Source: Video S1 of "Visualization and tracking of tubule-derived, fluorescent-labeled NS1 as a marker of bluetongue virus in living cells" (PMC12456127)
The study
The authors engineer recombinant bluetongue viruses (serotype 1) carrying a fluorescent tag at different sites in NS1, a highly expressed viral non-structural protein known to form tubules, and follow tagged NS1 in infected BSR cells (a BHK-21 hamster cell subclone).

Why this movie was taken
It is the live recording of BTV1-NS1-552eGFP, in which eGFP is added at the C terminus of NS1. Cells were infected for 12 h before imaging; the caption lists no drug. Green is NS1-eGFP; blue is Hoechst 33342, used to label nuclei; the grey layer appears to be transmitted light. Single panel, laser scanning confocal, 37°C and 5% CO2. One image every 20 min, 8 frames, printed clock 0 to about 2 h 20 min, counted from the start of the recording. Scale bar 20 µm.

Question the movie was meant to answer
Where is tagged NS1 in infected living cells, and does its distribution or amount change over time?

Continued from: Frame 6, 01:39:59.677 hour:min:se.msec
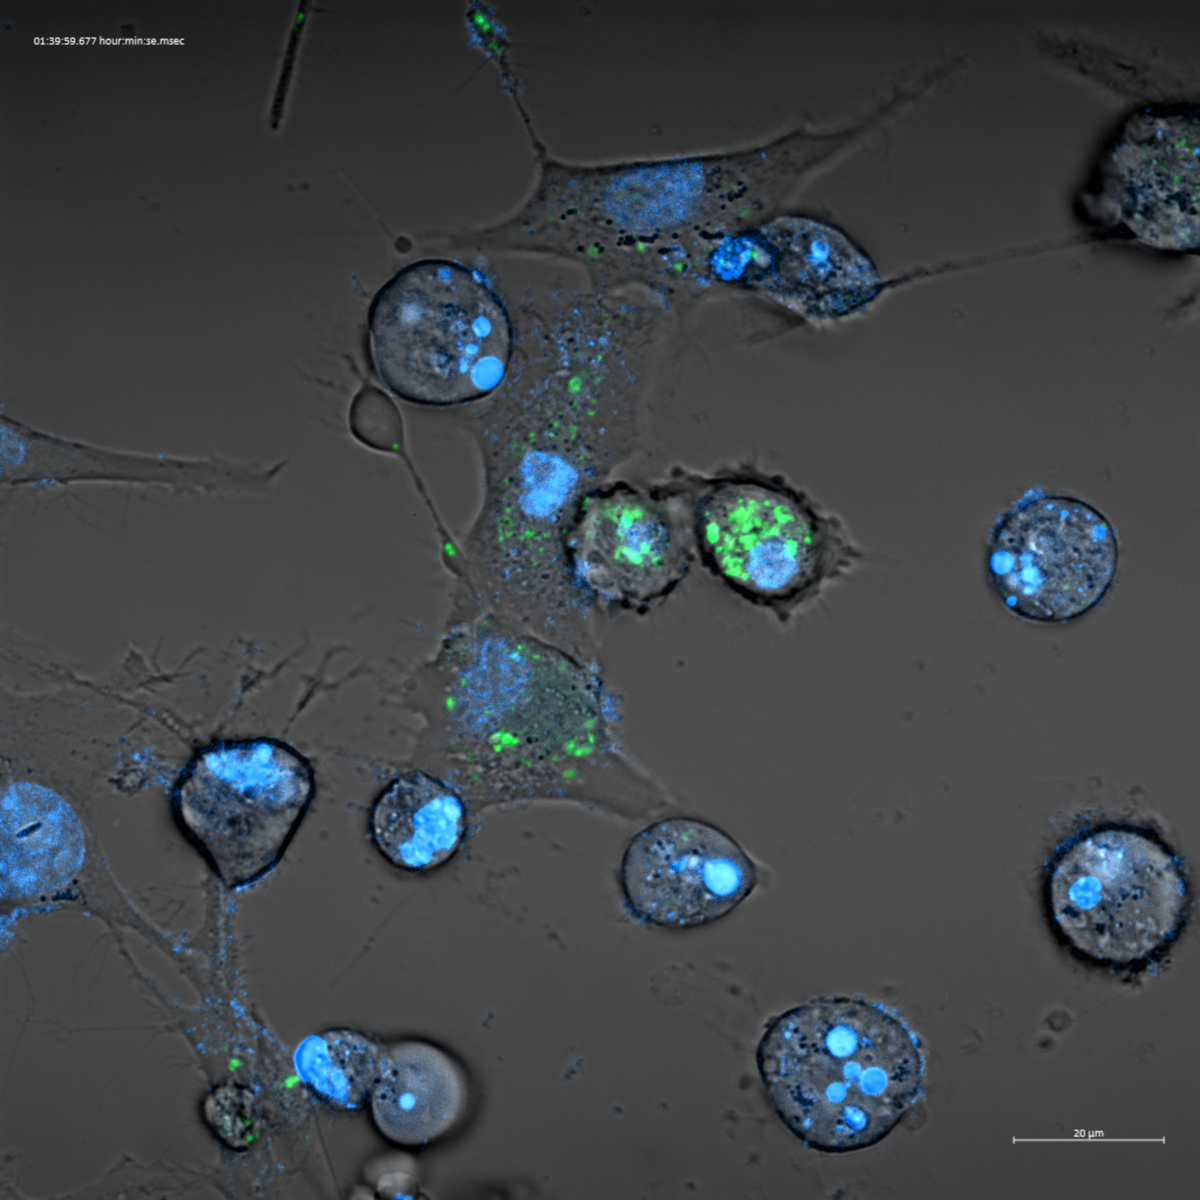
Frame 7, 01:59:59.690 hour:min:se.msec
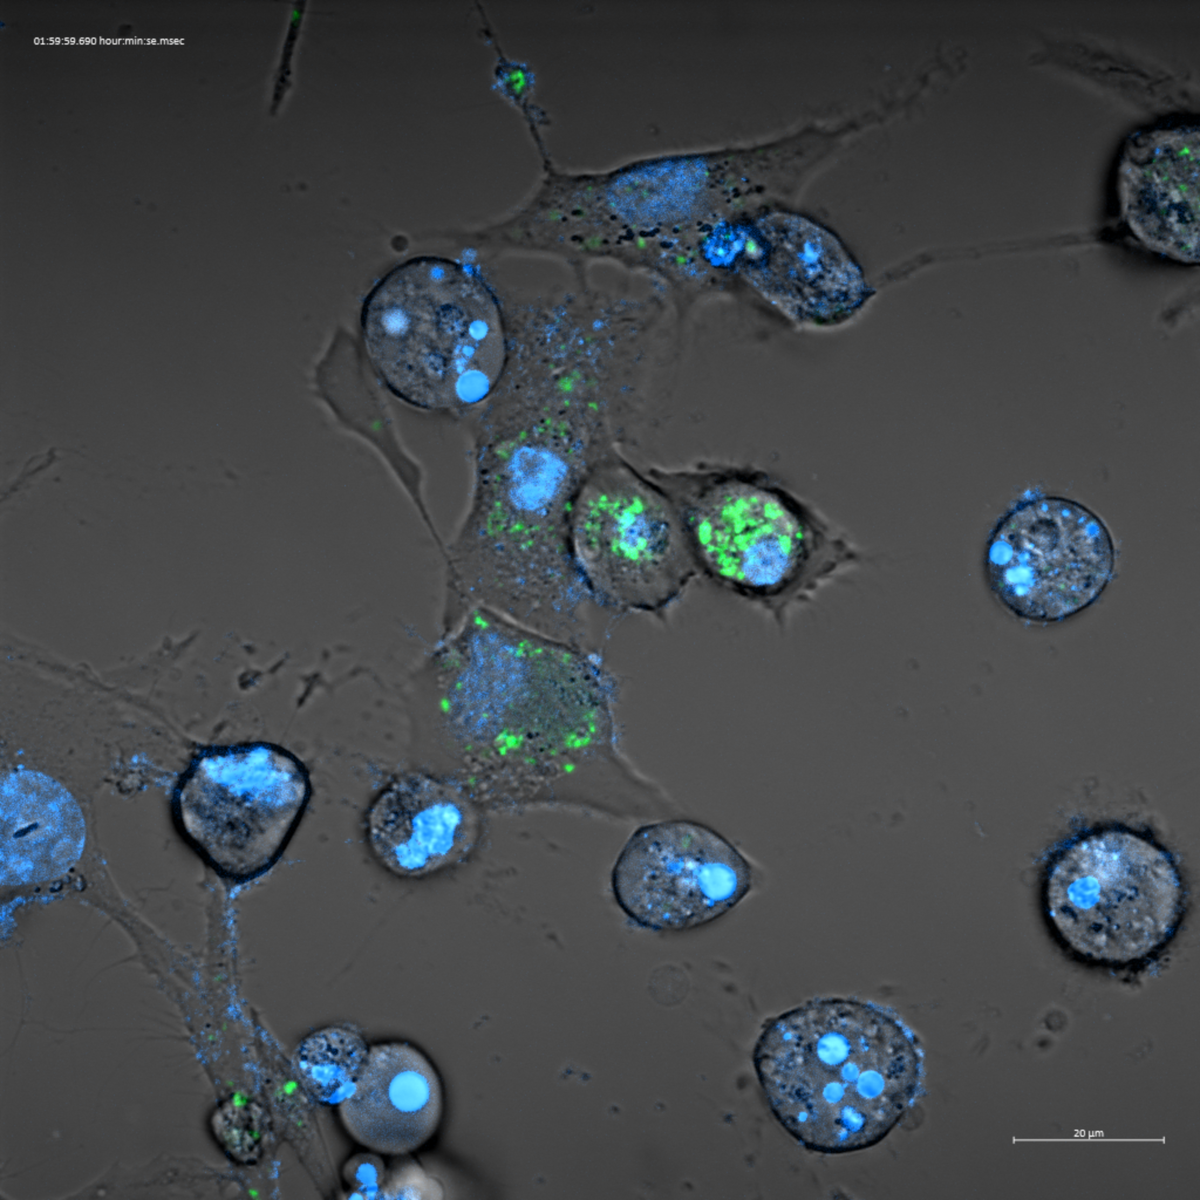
A small rounded dying cell below the flat cell appears to be losing its surface integrity. Its sharp refractile outline has largely faded and its edge has spread outward, while its condensed chromatin stays in place. Rupture of a dead cell's membrane, as in secondary necrosis, is likely, though no dye tests it.

The flat cell's long arm has re-spread beside the grape-like dying cell: its bulb is now a thin, angular sheet on a tapering stalk, so membrane and adhesions there still recover, probably through renewed actin protrusion. The arm's brightest NS1 focus has left its swelling, and one of the same size now sits about 10 µm away at the cell body's edge. It probably completed its inward journey just as the arm extended, which passive carriage by retraction would not predict, but 20 min gaps cannot prove identity. The upper strand's NS1-bearing swelling has returned about 8 µm toward the upper cell, and its separate foci now form one compact clump.

The left NS1-rich cell has a broader, smoother margin, with more small NS1 foci beside its central clumps, perhaps exposed by flattening. The right cell keeps coarse clumps, and both nuclei remain uncondensed. NS1 area also rises in both flat cells, with steady Hoechst signal, so local accumulation is likely.

In the lower-left fragmenting cell, the clear body now shows a chromatin ball about 5 µm wide while the granular body's chromatin bulge has shrunk; transfer, rotation or focus could explain this.

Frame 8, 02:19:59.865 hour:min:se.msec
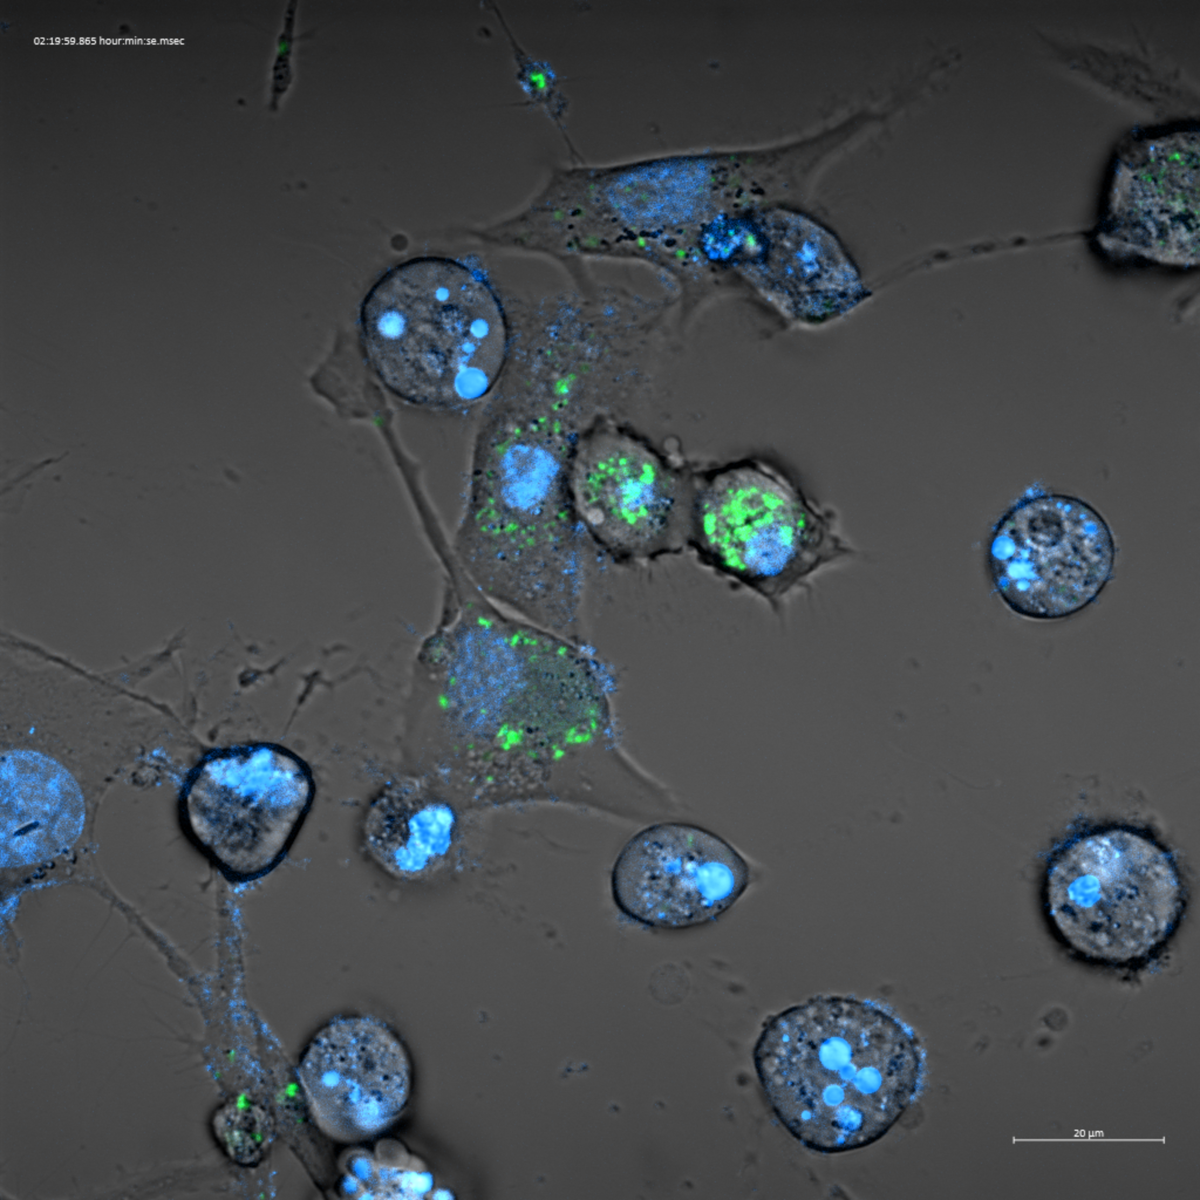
The left NS1-rich cell has contracted again, reversing its recent flattening: its margin is ruffled and spiky, small blebs sit near its junction with the right cell, and its NS1 and nucleus have shifted about 5 µm away from the flat cell below. Renewed cortical tension with partial loss of adhesion is probable. Its clumps kept their coarse, perinuclear layout, and neither NS1-rich nucleus has condensed into balls.

Across 2 h 20 min, NS1 stays mostly in lasting assemblies, but its amount has grown in cells that began with less. In the flat cell below, in-focus NS1 area has risen almost steadily from about 11 to 20 µm²; in the flat cell beside the left NS1-rich cell it has risen from about 2 to 9 µm². Continuing synthesis and assembly probably explain this, although focus may contribute. The right NS1-rich cell shows no such trend, but its brightest clumps reach the display limit.

The flat cell's long arm has thickened, probably refilling with cytoplasm. On the upper strand, the NS1-bearing swelling moved about 3 µm sideways as the strand's base shifted the same way, so movement of the strand explains this step.

The small rounded dying cell has now lost nearly all of its sharp outline around persisting chromatin, supporting rupture. In the lower-left fragmenting cell, one sphere about 15 µm wide, with granular and clear zones, replaces the two bodies, probably because they merged without yet fully mixing; rotation remains possible.

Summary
Bluetongue virus replicates in the cytoplasm, where its abundant NS1 protein is known to assemble into tubules. Throughout the recording, NS1-eGFP forms coarse clumps and smaller foci, mainly around nuclei, and its load differs greatly between neighbouring cells. Two adjoining cells carry the most. They change shape reversibly: both contract by 20 min, the right cell withdraws its pointed margin at 1 h and regains it by 1 h 20 min, and the left flattens at 2 h before contracting again. Neither nucleus condenses. Their clumps travel with the cell bodies, and the flat cell below keeps its larger clumps in nearly the same arrangement, so the assemblies are long-lived. NS1 nevertheless increases in several cells that began with less.

Apoptosis-like breakdown proceeds in cells with little visible NS1. The grape-like cell becomes a smooth sphere with chromatin balls by 1 h 20 min and widens by 1 h 40 min. A small rounded cell loses its sharp outline from 2 h, probably by rupture. The lower-left fragments become one sphere by 2 h 20 min, probably through merging.

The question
Tagged NS1 lies mainly in cytoplasmic, perinuclear clumps, with smaller foci in cell bodies and thin processes. Location is answered clearly. Amount does change, unevenly: in-focus NS1 area rises from about 11 to 20 µm² in the flat cell below and from about 2 to 9 µm² in the flat cell beside the left NS1-rich cell, and foci also brighten at lower left. Nuclear Hoechst stays roughly level, so a general rise in display brightness is unlikely; synthesis and assembly are probable, but focus may contribute. The right NS1-rich cell shows no trend, although its brightest clumps reach the display limit. Single planes and 20 min gaps limit measurement, and tubules cannot be resolved. Without untagged virus or uninfected controls, effects of the tag or infection remain untested.

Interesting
1. Dying cells mostly show little NS1, whereas the NS1-richest cells survive these 2 h 20 min. NS1 may accumulate before death, be lost during it, or mark a different infection course; uninfected bystanders may also die. In other work, bluetongue virus activates caspases and apoptosis in cultured mammalian cells (PMC3002312). The pattern is clear but the sample small. Longer tracking with a caspase reporter and staining for another viral protein would test this.

2. One NS1 focus in the flat cell's long arm moves toward the cell body in every interval from 20 min to 2 h, about 21 µm in all, before, during and after the arm's retraction. Directed transport is plausible, perhaps along microtubules, and NS1 gathers near the centrosome in infected BHK-21 cells (PMC3874736). In the authors' nocodazole recording, NS1 foci grow while scattered through a cell, which fits but is not a matched control. The last steps are long enough to leave identity uncertain. Faster imaging with labelled microtubules, with and without nocodazole, would test it.

3. The flat cell below holds a hazy zone about 16 µm wide beside its nucleus, with NS1 clumps around its edge in every frame. It carries Hoechst-channel signal roughly 40% as strong as the nucleus, plus weak diffuse NS1-eGFP. It could be thick or crowded cytoplasm, a second nucleus or an overlapping cell out of focus, or a viral inclusion. Its persistence is clear, its identity very uncertain. Z-stacks, staining for the viral inclusion protein NS2 and correlative electron microscopy would distinguish these.

